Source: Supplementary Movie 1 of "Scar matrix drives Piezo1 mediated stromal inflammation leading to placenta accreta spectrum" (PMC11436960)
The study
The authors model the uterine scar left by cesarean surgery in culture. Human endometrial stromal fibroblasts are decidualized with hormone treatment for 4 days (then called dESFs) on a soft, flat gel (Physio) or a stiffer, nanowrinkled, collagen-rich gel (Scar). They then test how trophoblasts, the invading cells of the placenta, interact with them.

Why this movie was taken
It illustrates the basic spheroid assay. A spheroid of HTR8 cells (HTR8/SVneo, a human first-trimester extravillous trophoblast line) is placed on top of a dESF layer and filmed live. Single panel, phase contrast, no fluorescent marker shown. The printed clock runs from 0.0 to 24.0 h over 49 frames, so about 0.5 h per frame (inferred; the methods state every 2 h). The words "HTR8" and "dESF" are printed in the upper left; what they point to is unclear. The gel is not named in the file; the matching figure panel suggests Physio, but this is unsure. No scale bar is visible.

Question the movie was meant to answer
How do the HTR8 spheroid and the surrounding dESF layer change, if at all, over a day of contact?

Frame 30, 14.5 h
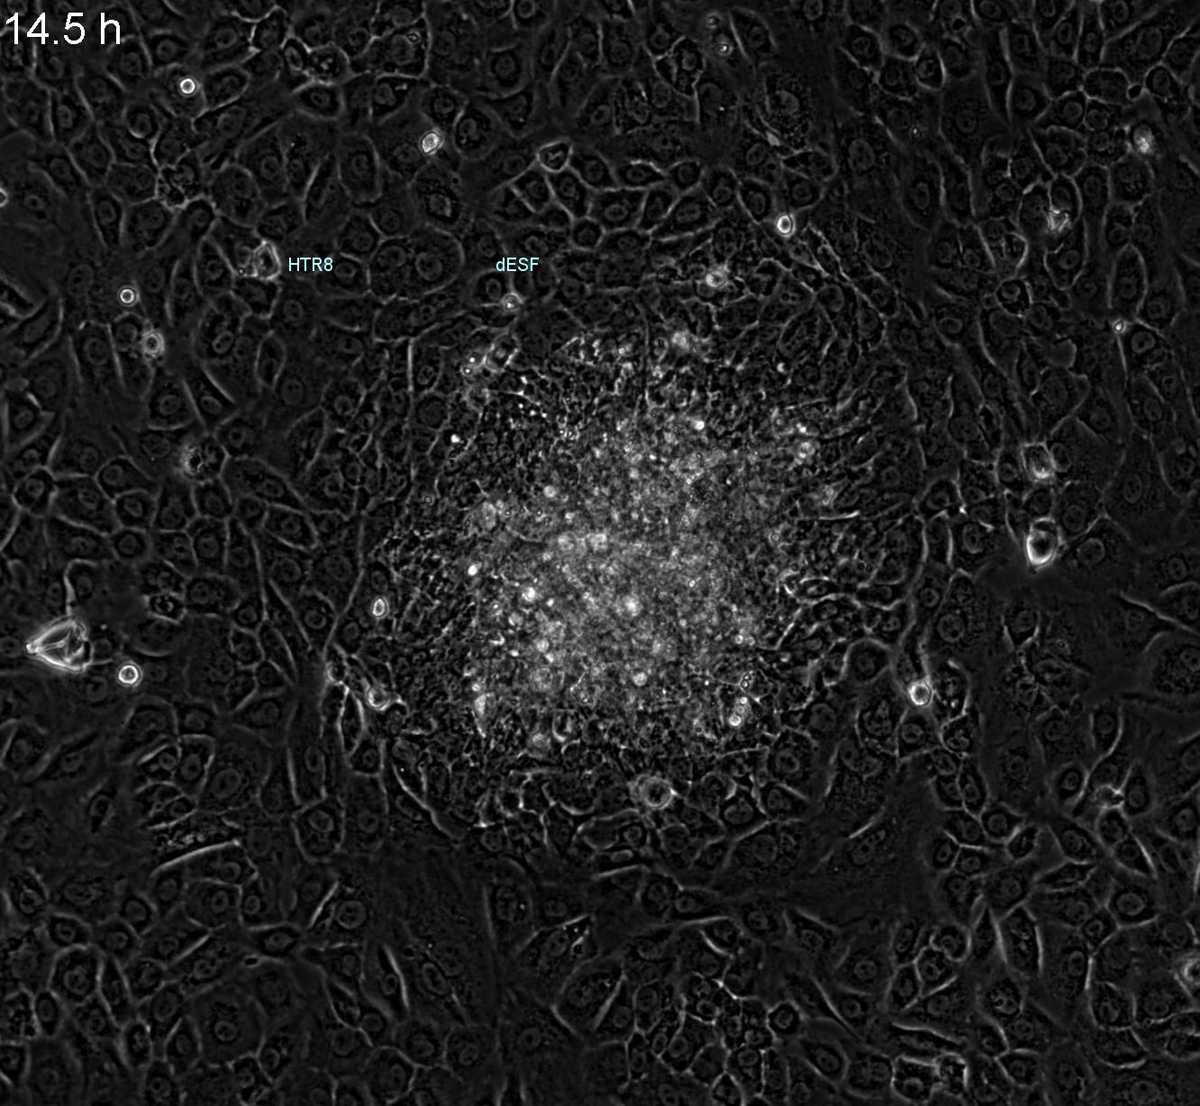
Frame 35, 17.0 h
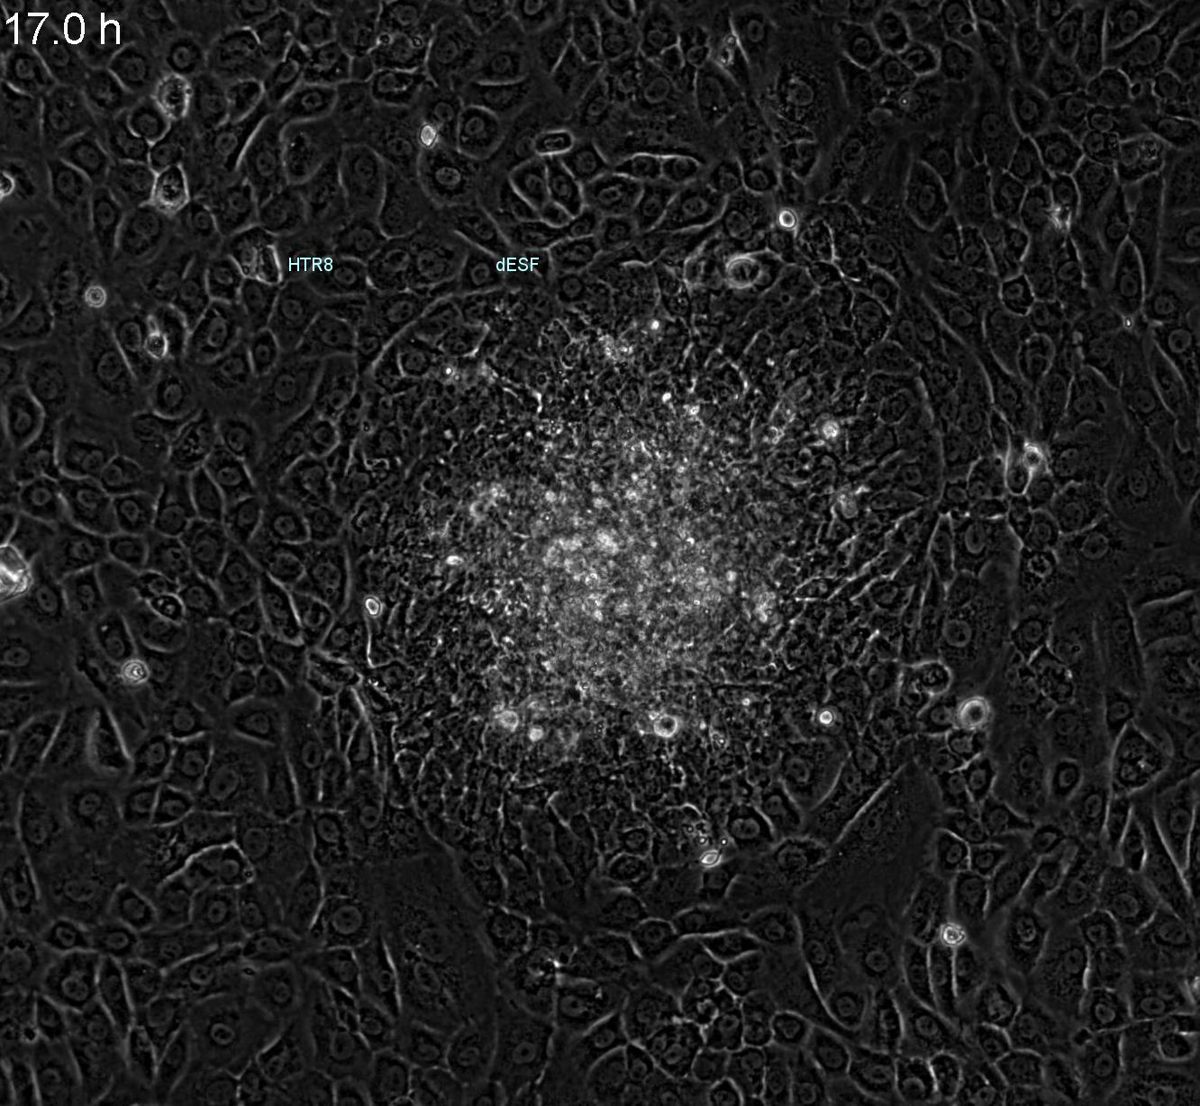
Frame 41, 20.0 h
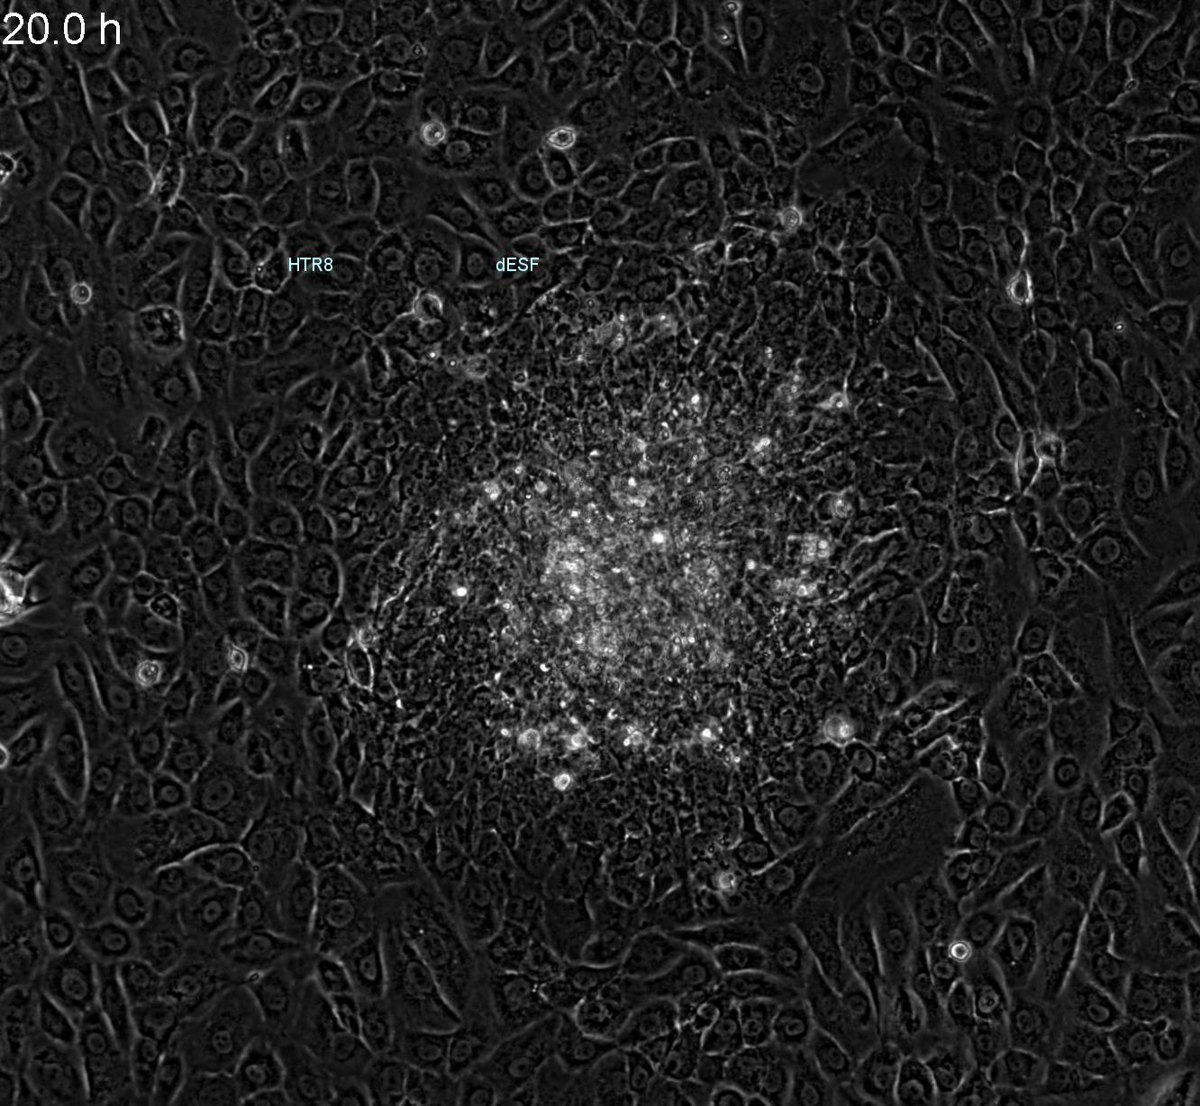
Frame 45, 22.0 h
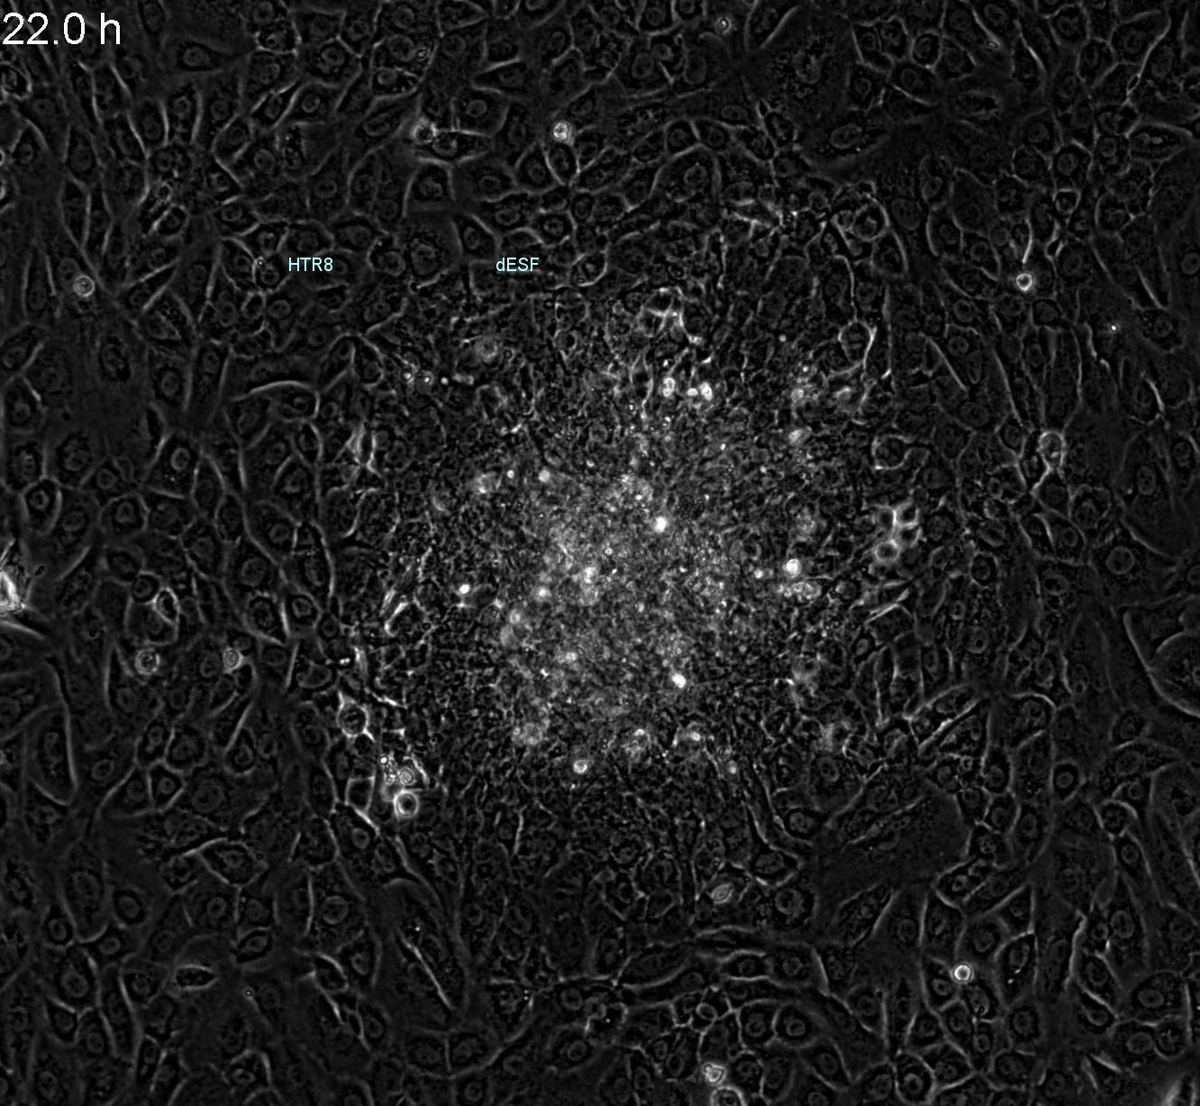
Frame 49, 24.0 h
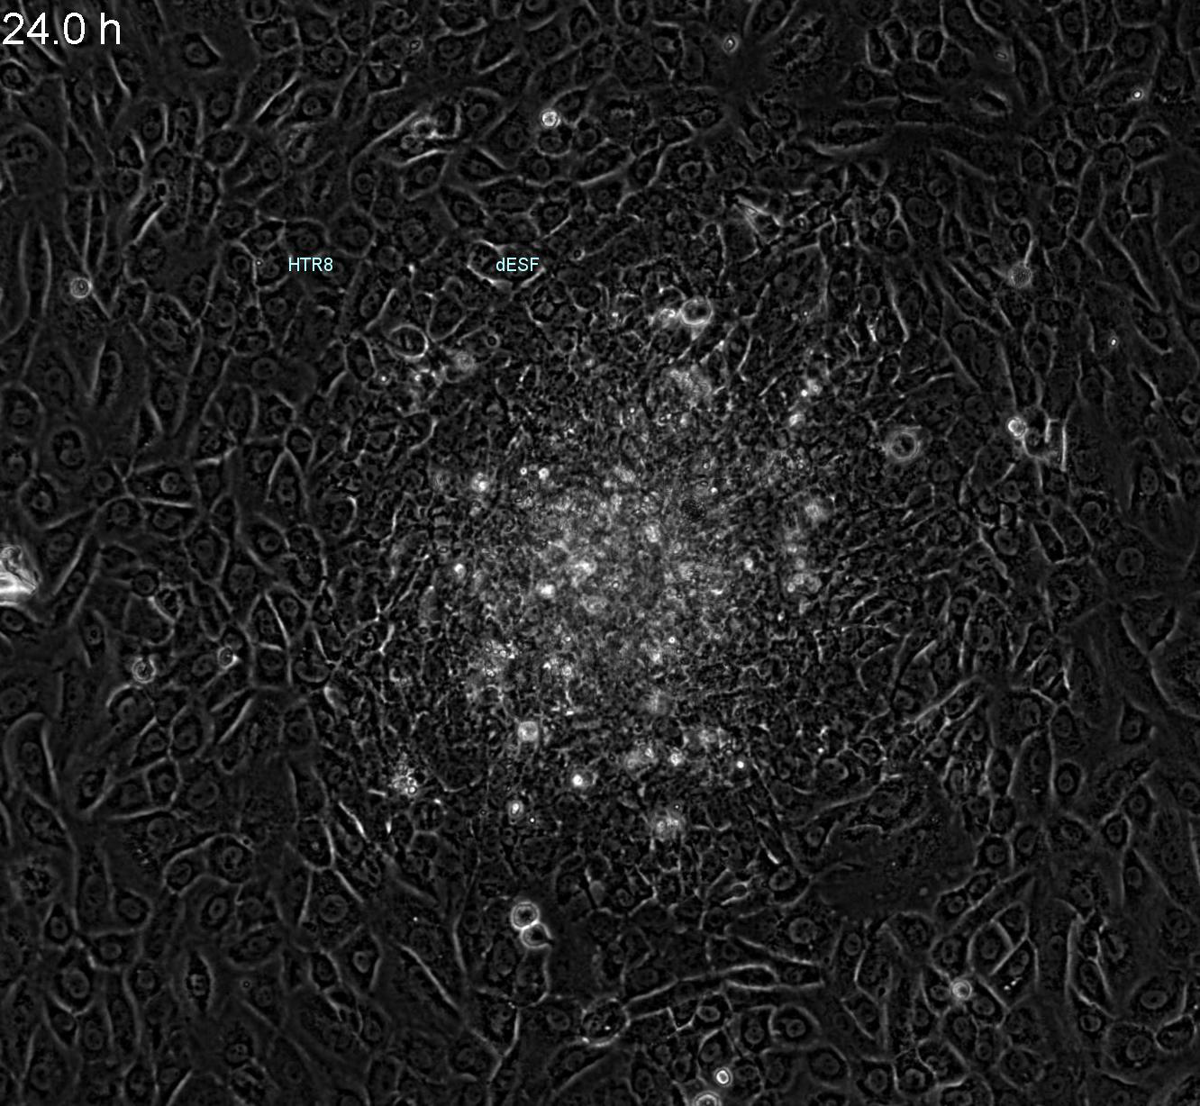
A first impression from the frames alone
A chain of bright cells appears abruptly and fades on the flank where the host layer moves slowest. Seen: near 20.5-21.5 h, a curved chain of bright-edged, slender or rounded cells, several cells long, stands out on the left. A touching pair and a vesicle cluster lie on or near it, and the chain has faded by 24.0 h. The notes record the slowest outward motion on this side. Inference: pressure may build where the host yields least, until a line of cells buckles, thickens or is squeezed upward and some die. A coordinated contraction or a burst of unrelated mitoses could look similar. Crowding-driven extrusion is known in epithelia, but the movie does not show it at this interface.

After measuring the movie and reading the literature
Left-side bright chain: neighbouring cells rounding up
A bright chain beside the spreading placental-cell clump at about 20 hours is real, but it is made of a few neighbouring cells briefly rounding up (2 of 5 clearly become pairs, as in division), slender cells and one breaking-up cell, and flashes on other sides are as strong, so it is not evidence that cells were squeezed upward.

First, what could not be tested: there is no DNA label, cell-type label, z-stack or second phase-contrast movie, so division, cell identity and lifting cannot be proved or excluded.

As the HTR8 spheroid flattens over the stromal layer it makes a belt of packed cells. The first reader saw a bright chain on its left at about 20.5-21.5 h and proposed that pressure built up where the layer yields least, until cells buckled or were squeezed up.

The flare is real. Bright pixels in that patch rise from 4% at 19.5 h to 11% at 20.5-21 h and fall below 3% by 22.5 h, with no change of sharpness far away and no splice. It is less abrupt than described: slender oblique lines are there from about 18.5-19 h and thin ones remain at the end.

Followed cell by cell, five cells round up on this arc between 20 and 22.5 h. Two of the five are seen as touching pairs, as in division; one of these is followed by slender bright cells. Three re-flatten without visible daughters. A vesicle cluster, probably a dying cell, stays beside the lower pair. Nine of 15 roundings listed round the whole belt show a pair, seven of them outside this arc. Against my reading, in a shuffled review of the 48 strongest belt flashes only 8 were pairs and about 7 simple roundings; the rest were compact bright cells, vesicles or debris. So division explains part of the chain, and contraction of the slender cells stays open.

The mechanical claim fails its own test. The left is the slowest of 12 directions (1.08 px per frame). But of 118 belt flashes only 6 are in the slowest sector, the joint lowest count; flash number does not track speed (rho +0.41, P=0.18) and peak flash is stronger on fast sides (rho +0.62, P=0.03); neither tracks radial shortening. Net area strain at the chain is positive before 20 h, though second lowest of 12 patches. Radial shortening there is non-zero but larger in three other directions, of which 330 deg also flashed. Flow tracking in the belt is only moderately correlated, so this weakens compression rather than closing it.

The paper measures spreading area and flow only; Fig. 1, Supplementary Fig. 1 and the text, supplement and review passages read show no such chain. Rounding, pairing and re-flattening in phase contrast is documented (PMC7614879); brightening before crowding-driven extrusion lasts minutes in epithelia (PMC12571905).

Verdict: a real, ordinary event in one movie. A late rim wave of division is not excluded, but only 4 of 9 paired roundings fall in it.

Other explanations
(1) Pressure, buckling or upward squeezing at the slowest flank: about 0.08. For: left is slowest; area expansion there is second lowest of 12; radial shortening is non-zero (-0.45+/-0.10); a vesicle cluster forms. Against: net area strain positive before 20 h; shortening larger in three directions; flash number and strength not higher on slow flanks (6 of 118 at 180 deg; rho +0.41 and +0.62). Upward motion untestable in one plane. (2) Brief contraction or thickening of aligned cells or a rim cable: about 0.15. For: parallel bright slender cells f43-45 on lines present from f38-39, not shown to be daughters. Against: no inward pulse; mean radial speed stays 0.4-1.7 px/frame, though low correlation could hide one. (3) Focus or illumination: about 0.02. (4) Death alone: about 0.05; fits the vesicles and possibly A, not the pairs.

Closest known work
PMC7614879 (opened, passages): phase time-lapse of mitotic rounding, division and respreading in MCF10A; daughters re-occupy the mother's footprint. Same: round, pair, re-flatten. Differs: epithelial, 5-min sampling, no spheroid or stromal layer. PMC12571905 (opened, passages): crowded MDCK cells show junctional phase brightening ~6.5 min before live extrusion; states that stretch promotes division and crowding extrusion through Piezo1. Differs: minutes, epithelium, cells leave. PMC2858159 (opened, passages): blastocysts on decidualized stromal layers; no rim events in passages read. PMC11436960 (source, opened). What is left as new: only that such roundings and pairs are visible in the rim of this co-culture, a description, not a mechanism.

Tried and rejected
Ring detector: caught the known round cell only at threshold (0.6206 vs 0.62), missed visible ones, fired on debris; not used. Sector means too coarse alone. PIV strain used for sign and rank only. My earlier wording that the three directions with greater shortening showed no flashes was wrong: 330-350 deg flashed; withdrawn. My earlier title, mostly dividing cells, was too strong (2 of 5); withdrawn. Focus, drift, splicing rejected. Other movies cannot resolve cell shape.

